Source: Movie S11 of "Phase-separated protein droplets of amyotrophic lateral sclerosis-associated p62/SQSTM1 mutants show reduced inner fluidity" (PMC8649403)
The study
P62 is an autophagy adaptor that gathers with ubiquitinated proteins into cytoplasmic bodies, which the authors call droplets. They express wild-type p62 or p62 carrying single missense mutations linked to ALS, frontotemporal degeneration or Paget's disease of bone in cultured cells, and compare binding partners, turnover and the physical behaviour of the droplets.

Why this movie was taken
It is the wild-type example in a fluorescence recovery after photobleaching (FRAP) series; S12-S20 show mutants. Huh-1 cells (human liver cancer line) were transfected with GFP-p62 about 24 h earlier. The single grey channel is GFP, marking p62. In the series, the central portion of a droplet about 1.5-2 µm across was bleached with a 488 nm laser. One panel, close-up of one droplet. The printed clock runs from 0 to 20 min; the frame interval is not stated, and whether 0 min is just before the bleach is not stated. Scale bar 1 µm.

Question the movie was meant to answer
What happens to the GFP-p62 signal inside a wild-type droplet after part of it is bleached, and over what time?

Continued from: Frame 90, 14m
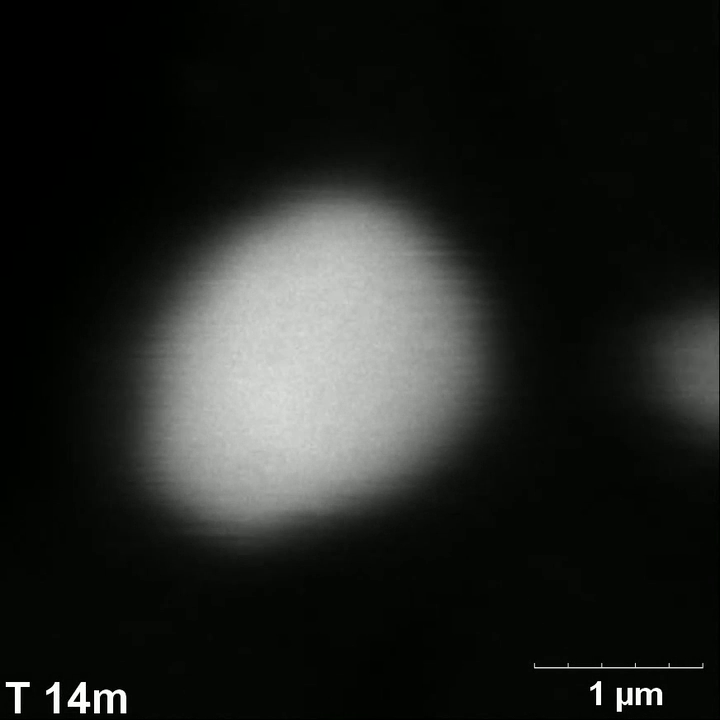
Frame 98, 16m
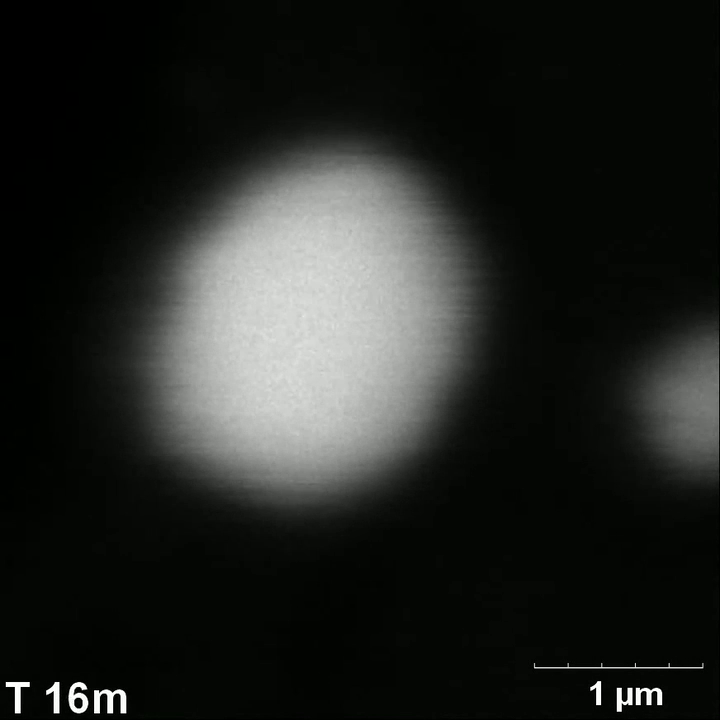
The wild-type p62 droplet loses its dent and settles into a smooth oval about 2 µm across. This is not a steady relaxation: early in the 15 min mark the flank flattens again and briefly shows a shallow notch, and only then does it fill out into a curve that lasts to 16 min. A soft p62 network pulled round by surface tension as a load is released would do this, though rolling could hide a fixed notch. Brightness dips slightly with the notch and rises as the flank fills, which suits a focus or tilt change better than new p62 arriving from the cytoplasm.

Inside, the slight one-sided excess is now barely visible and no bleached core returns, as expected for p62 that is close to fully mixed.

The neighbouring p62 body comes slightly farther into view, but it and the droplet shift about 0.2 µm in opposite directions, mostly early. Whole-field drift cannot explain that, so at least one moves independently, and they remain separate.

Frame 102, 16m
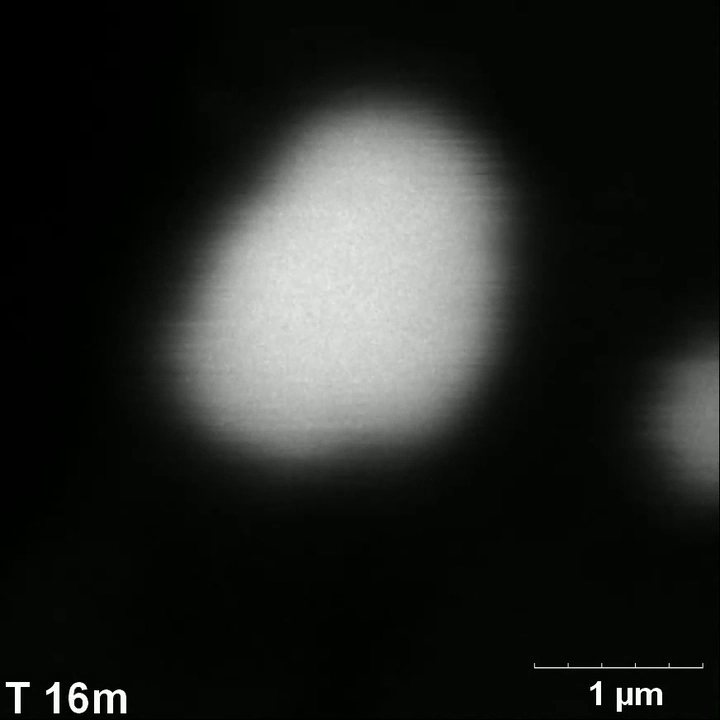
The wild-type p62 droplet loses its rounded outline again while its p62 stays well mixed, so the smooth oval at 16 min was not a resting shape. As the body moves roughly 0.3 µm in two similar steps, one flank first straightens and then sinks into a shallow dent. The end trailing the movement also flattens, with a slight hollow of its own.

Surface tension alone would not hollow out a rounded body, so moving cytoplasm or unlabelled organelles may be pressing a soft p62 network in more than one place. Rolling could also bring fixed notches into view. Unlike at 15 min, the interior does not dim as the dent forms, which slightly weakens a focus change as the cause but does not rule out tilt.

No bleached core reappears in the new outline, as expected if fluorescent and bleached p62 are thoroughly mixed. The neighbouring p62 body moves slightly in a partly different direction, but the gap between them stays close to 1 µm and there is still no contact.

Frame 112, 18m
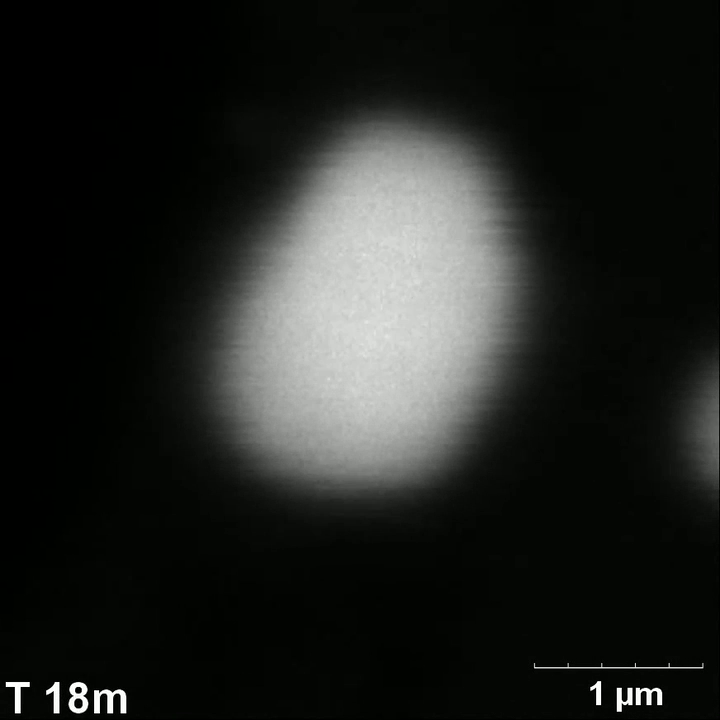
The wild-type p62 droplet fills in the hollows it showed at 16 min, then narrows, while its p62 stays well mixed. The trailing end recovers first, its hollow becoming a smooth curve within about a minute. The flank straightens, dents shallowly again late in the 17 min mark, and is nearly straight by 18 min. The end hollow was therefore not fixed in view, as expected if a soft p62 network relaxes when a load lifts, though rolling could also hide it.

The narrowing, from roughly 2.0 to 1.8 µm, comes with little lengthening, so the slice of droplet in focus shrinks. p62 is unlikely to leave that fast. Together with the blurred, dimmer flank, this favours tilt or focus change, although squeezing could thicken the droplet along the viewing axis.

No bleached core reappears. In the last step the droplet and neighbouring p62 body shift about 0.2 µm the same way, so shared cytoplasmic or whole-field drift explains this movement better than the earlier opposing ones. They remain separate.

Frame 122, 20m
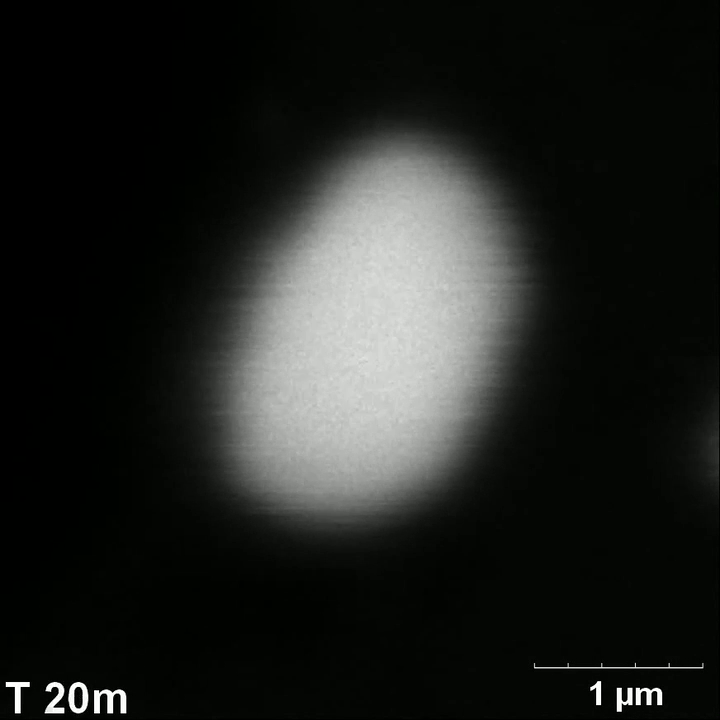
The wild-type p62 droplet ends the movie well mixed but more elongated, not rounder. Early on, its narrower end tapers beside a straight, briefly dented flank. The outline smooths during the 19 min mark, dents faintly again, and by 20 min is a clean oval of roughly 2.4 by 1.7 µm, its length now about one and a half times its width at half brightness. An easily flowing drop free of outside load should round up, so surface tension is not the main control of its shape over these minutes. The p62 network may be viscous or partly elastic, or still squeezed by its surroundings, and tilt could also contribute. From other work, p62 bodies in this cell line have been classed as low-liquidity gels (PMC7782522), which fits a body that mixes but rounds slowly.

Inside, brightness stays nearly steady and no bleached core returns. p62 therefore refilled most of the hole within 2-3 min, and no trace of it is visible in the later part of the movie. That shows a largely mobile local population, but not how much p62 came from the cytoplasm, nor the exact mobile fraction.

The neighbouring body slips mostly out of view without touching, so no fusion test occurred.

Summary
Wild-type p62 forms a dense cytoplasmic droplet. From other work, PB1 chaining and UBA–ubiquitin binding are both needed to build it (PMC5939046). Within the 0 min mark, the laser switched off most GFP in a zone about 0.6-0.7 µm across, leaving the droplet otherwise intact. Fluorescent p62 then refilled this zone, fastest at first: the core went from a fifth of the rim's brightness to nearly half in 20 s, about two-thirds at 1 min, more than four-fifths at 2 min and about nine-tenths at 3 min. The closed dip was gone by about 5 min and its last faint trace by 7-8 min. This is far slower than free diffusion, so repeated binding and release probably paces p62 movement. The far lobe stayed brighter for longer. From about 2 to 5 min the droplet lay in softer focus, and the difference then shrank abruptly as its edge sharpened, so part of that change is probably tilt or focus. From about 9 min the interior stayed almost even. Meanwhile the droplet drifted, dented and rounded repeatedly, ending as an elongated oval at 20 min. A neighbouring p62 body came to within about 1 µm but never touched it.

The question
The GFP-p62 signal returns to the bleached part of the wild-type droplet. Three different images fall in each clock minute, one about every 20 s, which puts the local half-recovery against the rim at roughly 40 s and most of the recovery within 2-3 min. The movie answers this clearly for local recovery, and shows that most nearby p62 is mobile. It answers only partly for the mobile fraction and the source of p62, because the focal slice probably changes and there is only one droplet. Earlier work gave an average recovery time of 9.2 min for bleached GFP-p62 bodies in the same cell line and called them gels (PMC7782522). Recovery here may look faster because only part of the droplet was bleached, leaving a reservoir beside the hole, and because recovery time may be defined differently. The mutants are not shown here.

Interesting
First, the droplet's total in-plane signal falls by about a quarter at the bleach, then climbs by about a sixth in the first 2 min, with no change in area or edge sharpness. In-plane mixing alone cannot do this. p62 may enter from other depths of the droplet or from the cytoplasm, though GFP dark-state reversal and the display's contrast could add to it (moderate confidence in supply from outside the slice, low for cytoplasm). Bleaching whole droplets, imaged in 3D, would test this.

Second, the droplet mixes within minutes yet ends more elongated than at any time since it rounded at about 7 min. In the companion wild-type time-lapse most bodies are round, and touching pairs fuse and round up over roughly 10-15 min, so flow is possible but slow. p62 may move through a partly elastic network, or organelles and filaments may squeeze the body (moderate confidence in the mismatch, low in the cause). Cytoskeletal drugs, membrane markers and fusion assays in 3D would help.

Third, the lobe lagged behind the small hole, and a slight excess stayed on its side to about 10 min. Distance alone could explain this: at about 0.001 µm²/s, evening out over the droplet's full length should take several minutes. A partial junction could also slow p62, but the step does not persist later, which argues against a lasting barrier (low confidence). Bleaching half a droplet, with and without a waist, would distinguish them.

